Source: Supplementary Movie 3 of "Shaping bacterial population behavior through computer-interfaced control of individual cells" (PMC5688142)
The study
The authors grow Escherichia coli in a microfluidic "mother machine", measure fluorescence every 6 min, and use projected light to control a light-regulated gene (CcaSR system) in individual cells.

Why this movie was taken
It follows two cells under open-loop control, meaning both get the same light sequence, computed in advance from an average-cell model without feedback. Top two panels: cells 1 and 2 in their growth channels. Cyan is Cerulean CFP, the light-controlled reporter. Yellow outlines mark mother cell and daughters, extracted from constitutive Venus YFP (not shown as a colour). Grey boxes are the mother-cell measurement regions. The strip under each image appears to be the light record (green activates, red represses). Third panel: CFP fluorescence (a.u.) of cell 1 (dark orange) and cell 2 (orange), with the target as a thin red line. Bottom panel: each cell's "responsiveness", a model-estimated state. The x axis counts 6-min loops, about 100 to 300 (roughly 10 to 30 h); the description says 30 hours. No scale bar.

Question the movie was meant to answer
How does CFP in each cell behave over time, relative to the target and to the other cell, under this light program?

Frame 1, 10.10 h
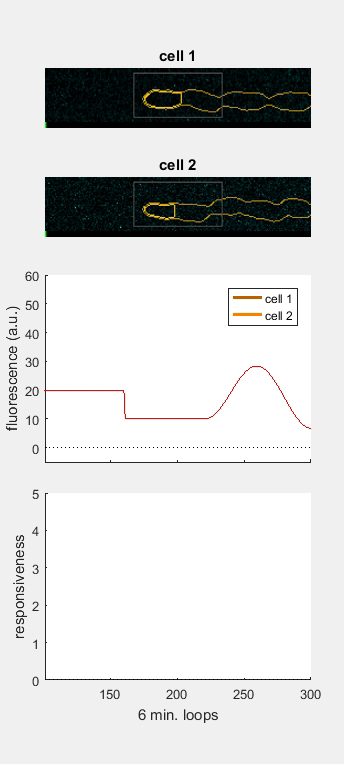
Two lineages of E. coli are growing in dead-end channels, each with a mother cell held at the closed end and its descendants lined up toward the open end, where growth pushes them out. The dips in each outline probably mark boundaries or constrictions between successive cells, as expected of dividing chains.

From other work on CcaSR, green light drives the sensor kinase CcaS to phosphorylate CcaR, which then switches on the output promoter, here making Cerulean CFP; red light reverses this. CFP is probably stable, so a cell would lose it mainly by dilution through growth and division. Synthesis can therefore start soon after a light change, but CFP rises with a delay for transcription, translation and maturation, and its fall is limited by growth rate.

Both cells are about to receive one precomputed light program whose target holds at 20, drops to 10 near loop 160, then rises to about 28 and falls. Without feedback, differences in expression capacity or growth should go uncorrected.

At present both lineages look essentially uninduced: CFP inside the outlines is no brighter than the surrounding noise, far from the target of 20. The light record is just beginning with green, so activation may have started, but no reporter has visibly accumulated.

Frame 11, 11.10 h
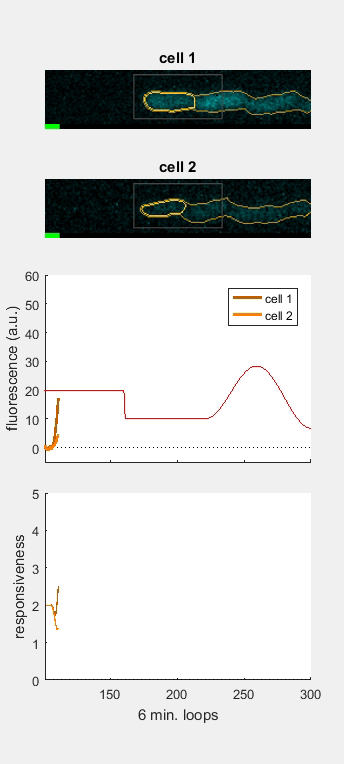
Both lineages have now switched on the CcaSR output promoter under unbroken green light, but they make Cerulean at very different rates. CFP stays near zero for roughly 40 min, consistent with the expected delay for phosphorylation, transcription, translation and maturation, then climbs: cell 1 reaches about 17, close to the target of 20, while cell 2 is only at about 4–5.

Because both receive the same light, the gap most likely comes from the cells themselves, perhaps their amounts of CcaS, CcaR or chromophore, reporter gene copies, or growth rate. Both mothers appear to have divided during this hour, and division alone splits CFP without lowering its concentration, so it does not readily explain cell 2's lag. Descendants near each mother are also brighter than she is, so siblings differ too.

The responsiveness estimate, starting at 2, dips in both, probably because CFP lagged the model, then rises to 2.5 in cell 1 and falls to about 1.4 in cell 2. In open loop, this cannot adjust the light.

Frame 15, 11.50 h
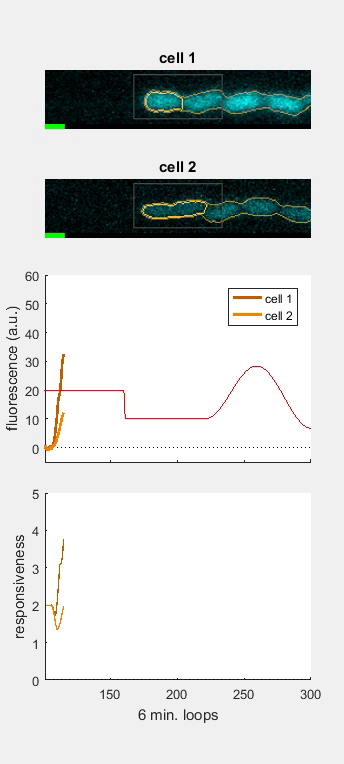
Both lineages keep making Cerulean under unbroken green light, and cell 1 has now overshot: its CFP passes the target of 20 and reaches about 32, while cell 2 rises from about 4–5 to 12. The program cannot sense the overshoot, so green light presumably keeps CcaR phosphorylated and the promoter active in both cells. Cell 1 gains CFP about twice as fast.

Cell 1's mother elongates, constricts and divides, yet her CFP climbs straight through, supporting the earlier point that division partitions reporter without lowering its concentration. Cell 2's mother lengthens by nearly half without dividing. Before cell 1 divides, the two mothers elongate at similar rates, so faster dilution in cell 2 now looks an unlikely explanation; a difference in synthesis capacity probably dominates.

Cell 1's descendants remain brighter than their mother. The responsiveness estimates, about 3.75 and recovering to nearly 2, suggest that cell 2 is closer to the average model and was partly delayed.

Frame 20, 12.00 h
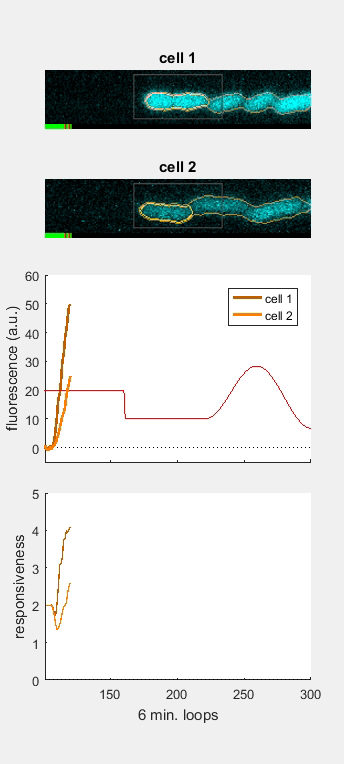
The program now breaks its continuous green with pulses of red, which should lower CcaR phosphorylation and throttle the promoter, yet both mothers keep gaining Cerulean. Cell 1 rises from 32 to about 50, and cell 2 from 12 to 25, crossing the target near 11.8 h. Continued rise fits partial green drive plus residual active CcaR, mRNA and maturing CFP, whose contributions cannot be separated here.

Cell 2's mother divides just after 11.5 h without losing CFP concentration, while cell 1's mother elongates by about 70% without dividing. From 11.6 h both lengthen by roughly half, implying doubling in about 40 min and similar dilution, so synthesis capacity still best explains the twofold gap. As CFP accumulates, this dilution removes more per loop, which probably helps slow cell 1 at the end.

Cell 1's nearest descendant is now dimmer than the mother. With responsiveness near 4.1 and 2.6, both cells exceed their starting estimate, so cell 2 is less average than I suggested.

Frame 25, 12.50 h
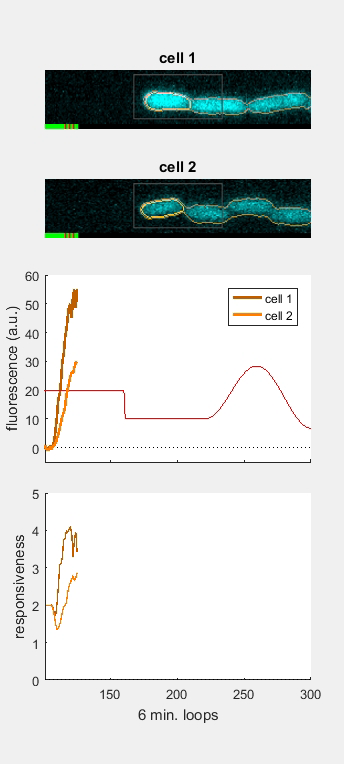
Cerulean accumulation is now slowing in both lineages as red pulses keep interrupting the green. Cell 1's CFP wavers between about 46 and 55 after its steep climb, and cell 2 gains only about 5, reaching 30, against roughly 13 in the previous half hour. Reduced CcaR phosphorylation probably cuts synthesis while growth dilutes a larger CFP pool. Cell 1's dips near 12.1 and 12.4 h recover within a loop or two, too fast for the promoter, so they are probably measurement or focus noise.

The promoters are not silent, though. Cell 1's mother divides just after 12.0 h and then lengthens by about half in 24 min; cell 2's mother lengthens by about 40% before dividing near 12.4 h. At those rates, stable CFP would fall by about a third or more in half an hour without new supply, so fresh or maturing reporter must be replacing it.

Similar growth again points to synthesis capacity behind cell 1's higher level. Cell 1 sits at over 2.5 times the target and cell 2 at 1.5 times, errors the fixed light sequence cannot correct. Responsiveness fluctuates around 3.3–3.9 in cell 1, suggesting its estimate has stopped rising, and creeps to 2.85 in cell 2.

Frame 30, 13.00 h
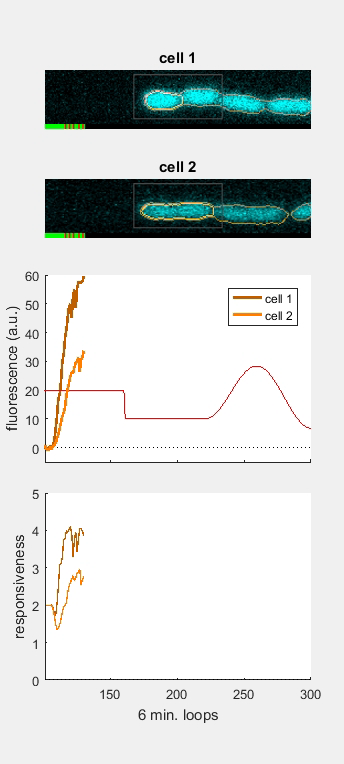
Both lineages are now close to a balance between Cerulean synthesis and growth dilution, but at levels well above the target of 20. As red pulses keep interrupting the green, cell 1 creeps from the low-to-mid 50s to nearly 60, so its earlier levelling off was a slowdown, not a plateau. Cell 2 reaches about 33.

Growth no longer separates them. Cell 1's mother lengthens by nearly 40% in 18 min before dividing near 12.9 h, and cell 2's by about 70% in 30 min without dividing, both implying doubling in roughly 40 min. With equal dilution of a stable reporter, cell 1 must be supplying CFP nearly twice as fast to hold its level, which strengthens the case for higher synthesis capacity.

Cell 2's brief fall to about 27 recovers too quickly to reflect promoter shutdown and is probably measurement noise; its responsiveness estimate dips with it, ending near 2.75. Cell 1's returns to about 4.

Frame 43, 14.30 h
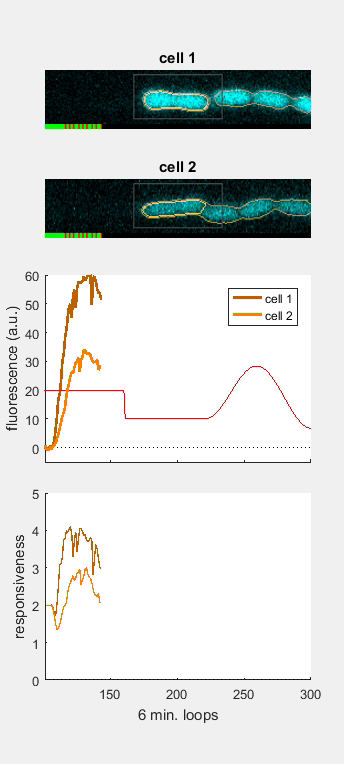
Both lineages have now tipped from gaining Cerulean to slowly losing it, so synthesis no longer keeps pace with growth dilution. Cell 2 peaks first, near 34 at about 13.2 h, and drifts down to about 28. Cell 1 stays near 60, where the axis may clip it, until about 13.9 h, then falls to about 52.

Faster growth does not explain the turn: cell 1's mother nearly doubles in length in the 36 min after dividing, and cell 2's gains about 75% in 30 min, much as before. Dilution alone would cut a stable reporter to about a third within an hour, so the promoters remain partly active between red pulses.

The responsiveness estimates fall to about 3 and 2, so the model credits both cells with weaker output than before. The parallel decline suggests a shared cause, perhaps delayed effects of reduced CcaR activation, while the nearly twofold gap persists. Cell 1's brief dip to about 50 near its division rebounds too quickly for dilution and is probably measurement noise.

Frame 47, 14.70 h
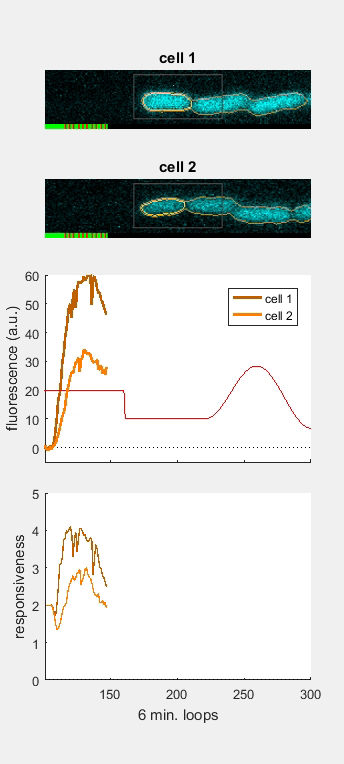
Cell 1's lineage is losing Cerulean steadily while cell 2's roughly holds, so their gap is starting to close. Cell 1's CFP falls from about 52 to 46–47; cell 2's wavers around 26–28, still above the target of 20.

Both mothers divide just after 14.3 h without a step in CFP. Over the next 18 min, cell 1's mother lengthens by about 40% and cell 2's by about a third, doubling times of roughly 40 min. Dilution alone would remove about a third of a stable reporter in 24 min, but cell 1 loses only about a tenth. Its promoter therefore still replaces most of what growth dilutes, while cell 2's supply nearly matches dilution.

Responsiveness drops to about 2.5 in cell 1 and just under 2 in cell 2. I earlier stressed a shared cause, but the unequal declines suggest a cell-specific part as well: cell 1's high synthesis capacity is probably drifting rather than fixed, perhaps through slow changes in CcaS or CcaR levels.

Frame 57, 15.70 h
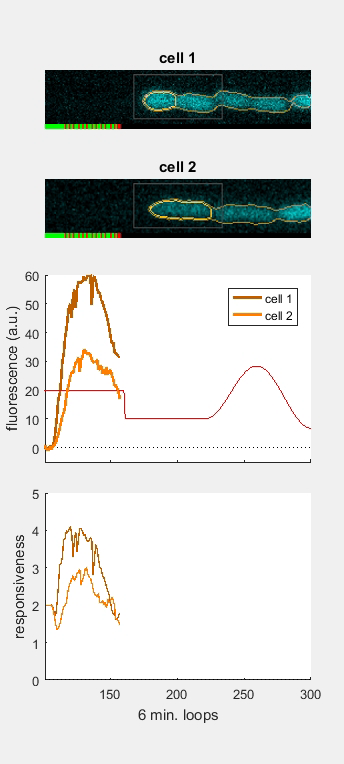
Both lineages are now losing Cerulean to growth dilution faster than their promoters replace it, but at different times. Cell 1 falls fastest first, from about 46 to 36 by 15.2 h, then slows toward 31. Cell 2 holds near 26 until about 15.0 h, then drops to about 18, passing below the target of 20.

Cell 2's mother divides once and then lengthens by about 70% in 30 min; cell 1's divides twice, without a matching step in CFP. A 40 min doubling time would remove about two-thirds of a stable reporter in an hour, yet each loses only a third, so synthesis is reduced, not absent.

Cell 1's responsiveness briefly falls below cell 2's, then both end near 1.5–1.75. Much of cell 1's remaining excess may therefore be CFP inherited from earlier, stronger synthesis, which supports drifting capacity. Longer red has just begun, probably anticipating the lower target, but too late to explain most of this decline.

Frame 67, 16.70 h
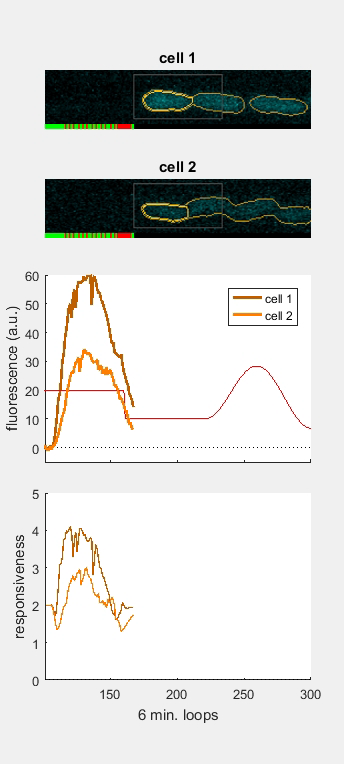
Sustained red light has now largely shut down the promoters, and growth is washing Cerulean out of both lineages. Cell 1 falls from 31 to about 14, slowly at first, as expected while residual mRNA and maturing CFP run out. Cell 2 falls from 18 to about 6–7, crossing the new target of 10 near 16.3 h and undershooting it, while cell 1 is still above.

After 16.0 h, CFP halves in roughly 35–45 min. Cell 1's mother more than doubles in length in 42 min before dividing, and cell 2's gains about 60% in 30 min between its two divisions, so dilution alone can explain nearly all the loss. Similar dilution shrinks the absolute gap but preserves a roughly twofold ratio, a memory of earlier synthesis.

Responsiveness settles near 1.95 and recovers from 1.3 to 1.75; with little synthesis to judge, the estimates may simply be relaxing toward the model average. Green has just resumed, without a visible response yet.

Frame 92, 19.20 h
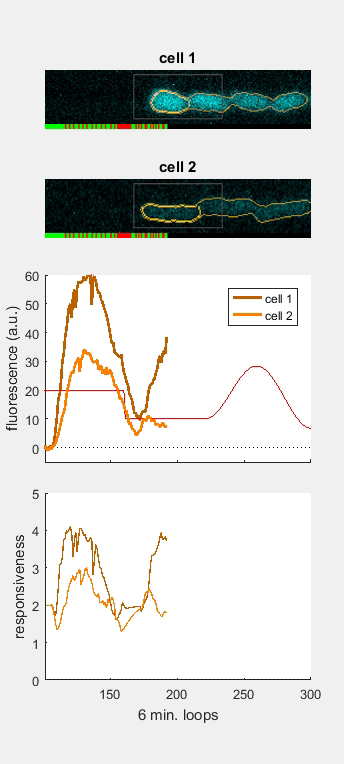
The same resumed green pulses have reactivated both lineages very unequally. CFP bottoms out around 17.1 h, near 10 in cell 1 and 5 in cell 2, about 25 min after green returned, consistent with the expression delay. Cell 1 then climbs steadily to about 38, nearly four times the target of 10. Cell 2 reaches only 10–11 near 17.9 h, then slips to about 7–8.

Dilution cannot separate them: between divisions both mothers lengthen by about half in 24 min, a doubling time of roughly 40 min. For a stable reporter, cell 1 must be making CFP well over five times faster by the end.

Responsiveness meets near 2, then diverges to about 3.8 and 1.8, so cell 1's high capacity, which seemed to have faded, has returned. This fits slow fluctuation, perhaps in CcaS or CcaR levels. At 17.9–18.4 h some of cell 2's descendants outshine their mother, so capacity also varies among relatives.

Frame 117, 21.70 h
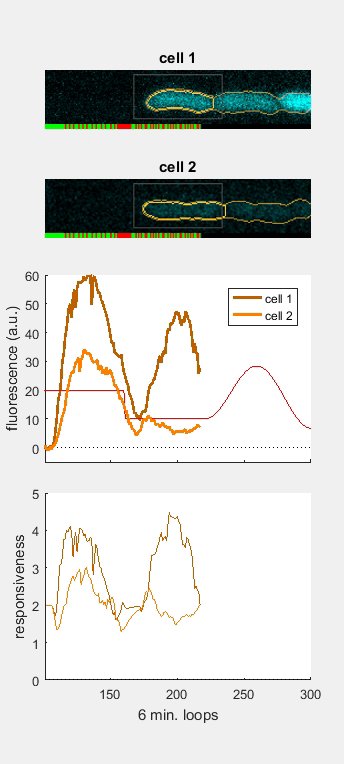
Cell 1's burst of Cerulean synthesis has ended without any obvious sustained change in the green–red pulse pattern, which stays near half green throughout, so its output capacity has fallen again from within. Its CFP climbs to about 47 by 20.0 h, holds in the mid-40s until about 20.9 h, then drops to about 26. Cell 2 sinks to 5–6, then recovers to about 8, just below the target of 10.

Growth does not explain the reversal: in the last 24 min both mothers lengthen by about 60%, a doubling in 35–40 min. Dilution alone would take cell 1 from 45 to just under 20, so its synthesis is greatly reduced but not zero.

Cell 1's mother and the sister born near 20.6 h start about equally bright, but by 21.3 h the sister's probable progeny are clearly brighter while the mother and her newest neighbour dim. Equal brightness at birth argues against unequal sharing of CFP itself. This adds unequal inheritance of the synthesis machinery, perhaps reporter plasmids or CcaS/CcaR, to the slow drift I proposed.

Responsiveness peaks near 4.5, before CFP does, then meets cell 2's at about 2, although inherited CFP still separates the cells threefold.

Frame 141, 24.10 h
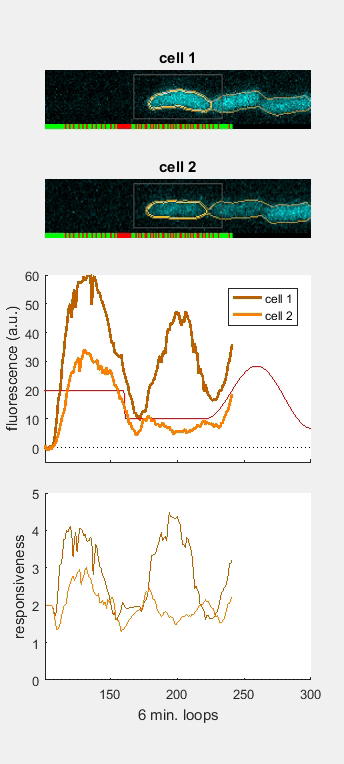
The program has strongly re-engaged the CcaSR promoter in both lineages, with green tracking the rising target. First, the two nearly converge: cell 1 dilutes to about 16–17 by 22.8 h while cell 2 hovers at 7–9. The pulses turn greener from about 22.2 h, and from about 23.2 h green is nearly continuous, broken only briefly by red near 23.9 h. Cell 2 climbs from about 23.3 h to 18–19, just under the target near 20. Cell 1 turns upward somewhat earlier and reaches about 35.

Cell 1's turn is too early for the expression delay after sustained green, so the greener pulses beforehand or internally recovering capacity probably began it. Cell 2 saw the same pulses and did not rise with it, which favours some recovery in cell 1 itself. Growth still matches: each mother divides at least four times, and both lengthen by about a third in the last 24 min.

The mother's rebound argues against a lasting loss of reporter plasmids or CcaS/CcaR at the division I highlighted. Responsiveness rises from about 1.65 to 3.2 in cell 1 and 1.5 to 2.2 in cell 2, so cell 2's near-match to target reflects near-average capacity, not correction.

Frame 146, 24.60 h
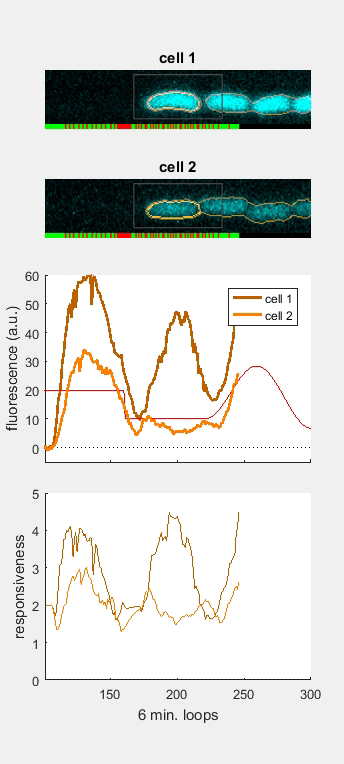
Unbroken green light is now driving strong Cerulean synthesis in both lineages, and each is climbing faster than growth can dilute it. Cell 2 rises from 18–19 to about 25–26, crossing the rising target and ending slightly above it. Cell 1 rises from about 35 to beyond 43, where the legend hides its curve. Its descendants brighten with the mother, so high output is shared across this lineage; part of the abrupt brightening near 24.5 h may reflect focus.

Growth does not favour cell 1: before both mothers divide near 24.5 h, its mother lengthens by nearly 30% in 18 min, and cell 2's by nearly 40%. Its higher synthesis capacity therefore still dominates, probably through more active CcaS/CcaR or reporter copies.

Responsiveness jumps from 3.2 to 4.5 in cell 1, matching its earlier peak, and to 2.6 in cell 2. Cell 2 is thus rising above average, and its match to target is probably transient.

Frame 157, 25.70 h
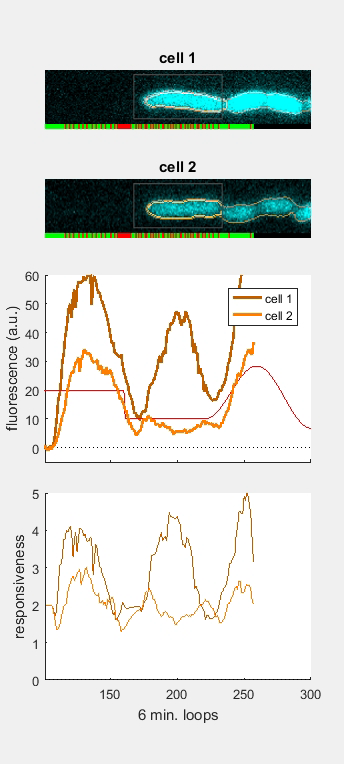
Both lineages keep accumulating Cerulean under almost unbroken green light and overshoot the target, which is levelling off near 28. Cell 2 climbs from 25–26 to about 36, so its match was indeed transient, while cell 1 leaves the 60-unit scale near 24.8 h, hiding its peak.

Growth remains similar: both mothers divide around 25.1–25.2 h, then cell 1's lengthens by about 70% in 36 min and cell 2's by nearly half in 24 min, a doubling of roughly 45 min. Higher synthesis therefore drove cell 1's overshoot.

That synthesis may now be fading. Cell 1's mother looks dimmer by 25.7 h while her new sister stays intensely bright, and her responsiveness falls from about 5 to 3.2. Red appears only as a brief pulse near 25.5 h, probably too late to explain this. It resembles the sister asymmetry at 21.7 h, suggesting unequal partitioning or independent drift, though saturation prevents measuring the difference. Cell 2's responsiveness slips to about 2.

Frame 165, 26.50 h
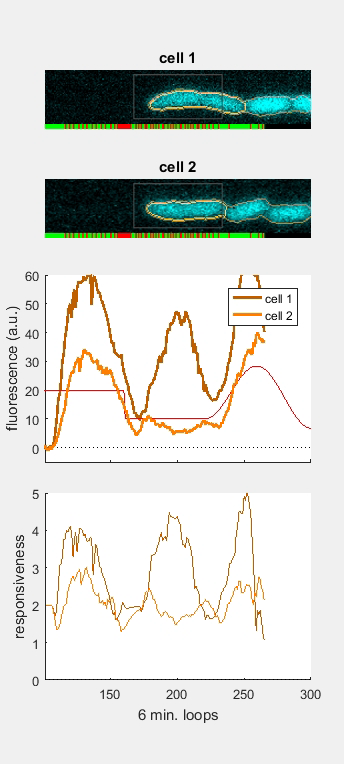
Cell 1's mother has nearly stopped making Cerulean although the light is still about two-thirds green, with brief red pulses recurring only from about 26.0 h, so her collapse comes from within. Her CFP re-enters the scale at about 57–60 near 25.9 h and falls to about 41 by 26.5 h. After dividing near 25.9 h she lengthens by nearly 60% between 26.0 and 26.5 h, which would dilute a stable reporter to about 37 without new supply, so little synthesis remains.

Cell 2's mother grows at a similar rate yet rises to about 40, then holds at 37–38, meaning her promoter roughly matches dilution. Synthesis capacity has therefore reversed: responsiveness falls to about 1.1 in cell 1, while cell 2's rises to about 2.75 before returning near 2.1.

Cell 1's newest sister, born near 25.9 h and then only slightly brighter than the mother, stays bright while the mother dims, and the older sister's branch remains saturated until it leaves view. This favours a heritable difference in synthesis arising around these divisions, perhaps in plasmid copies or CcaS/CcaR, over a channel-wide light effect. Both mothers remain above the target near 28.

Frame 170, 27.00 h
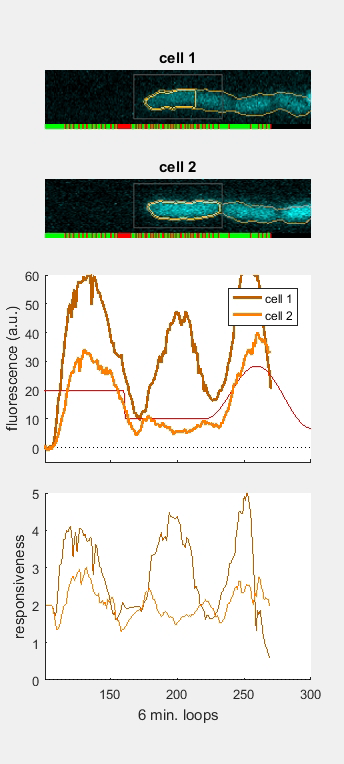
Cell 1's mother now makes almost no new Cerulean and simply dilutes what she inherited, even though the light still includes substantial green between red pulses. Her CFP halves from 41 to about 21, dropping below cell 2's for the first time near 26.6 h and below the target, now about 26, by the end. Between her divisions near 26.6 and 27.0 h she lengthens by about a third in 18 min, so dilution alone would leave roughly 25. The extra loss, mostly in the last loop, is probably measurement noise or focus.

Cell 2's mother lengthens by nearly 30% in 18 min after dividing, yet her CFP slips only from 37 to about 33, so her promoter still replaces much of what growth removes. Responsiveness falls to about 0.6 in cell 1, its lowest yet, but stays near 2 in cell 2.

Cell 1's sister born near 26.6 h is as dim as she is, while the neighbour beyond, the 25.9 h sister or her progeny, stays intensely bright until it leaves view near 26.9 h. Low output thus seems confined to the mother's most recent branch and was already set before the 26.6 h division.

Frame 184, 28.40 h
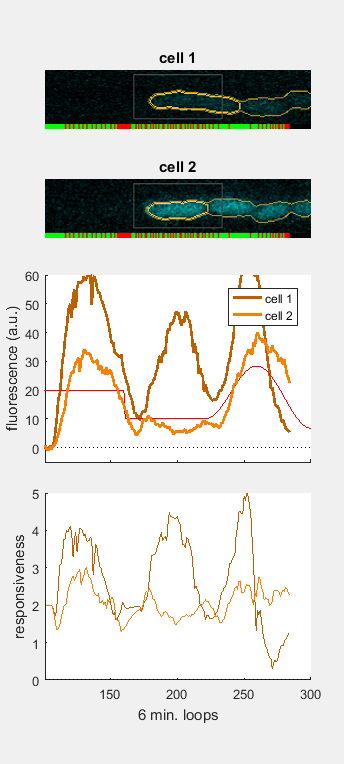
Cell 1's lineage is washing out its inherited Cerulean with little or no detectable synthesis, whereas cell 2's promoter still offsets part of its dilution. Red pulses have become more frequent and merge into continuous red near the end, lowering CcaR drive in both, but the same light leaves cell 1 near 6 and cell 2 at about 23, on opposite sides of the falling target near 14–15.

Both mothers now double in roughly 50 min, slightly slower than before, and both reach greater lengths before dividing: cell 1's about 1.5 times her early division length, cell 2's about 1.3 times. Division is therefore lagging growth in both. At that growth rate dilution alone would take cell 1 from 21 to about 6–7, nearly what happens, but cell 2 from 33 to only about 10. Cell 1's visible descendants also become dim, consistent with a low-output state inherited through several divisions.

Cell 1's responsiveness bottoms near 0.3 around 27.2 h, then recovers to about 1.25 without any CFP rise, so it is probably relaxing toward the model average. CFP pauses for one loop after 27.0 h before falling again, so the abrupt drop just before was at least partly noise.

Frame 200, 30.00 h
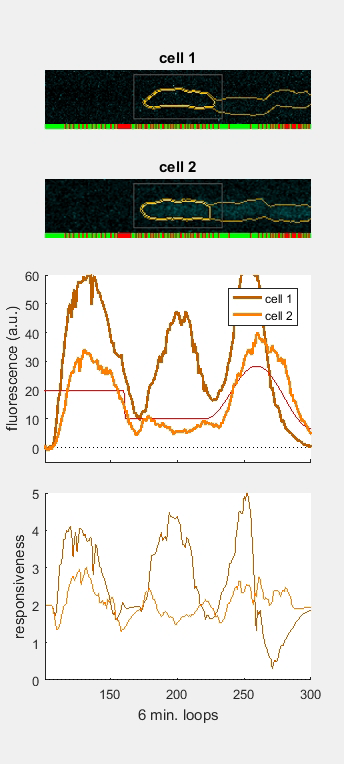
Red-weighted light now keeps CcaSR output low in both lineages, and growth clears most of the remaining Cerulean. Cell 2 finally joins cell 1 in washing out: its CFP falls from about 23 to 5, crossing the target near the end, while cell 1 fades from 6 to almost zero, and its descendants become nearly indistinguishable from background.

Cell 1's mother lengthens by about two-thirds in 30 min, a doubling near 40 min, while cell 2's gains only about half, still doubling in roughly 50 min. Dilution alone would take cell 2 to about 6 and cell 1 to just above 1, so net synthesis is close to nil despite interspersed green pulses.

Cell 1's mother keeps growing but divides late: near 29.4 h she is about twice as long as at her early divisions, then divides, regrows and divides again by 30.0 h. This mild filamentation delays division without slowing growth, so it should not change dilution.

Responsiveness converges near 1.9 in both, probably because such weak output says little about capacity, not because the cells have become alike. The same light thus left cell 1 swinging from several times above target to well below, while cell 2 stayed closer by chance of near-average capacity.

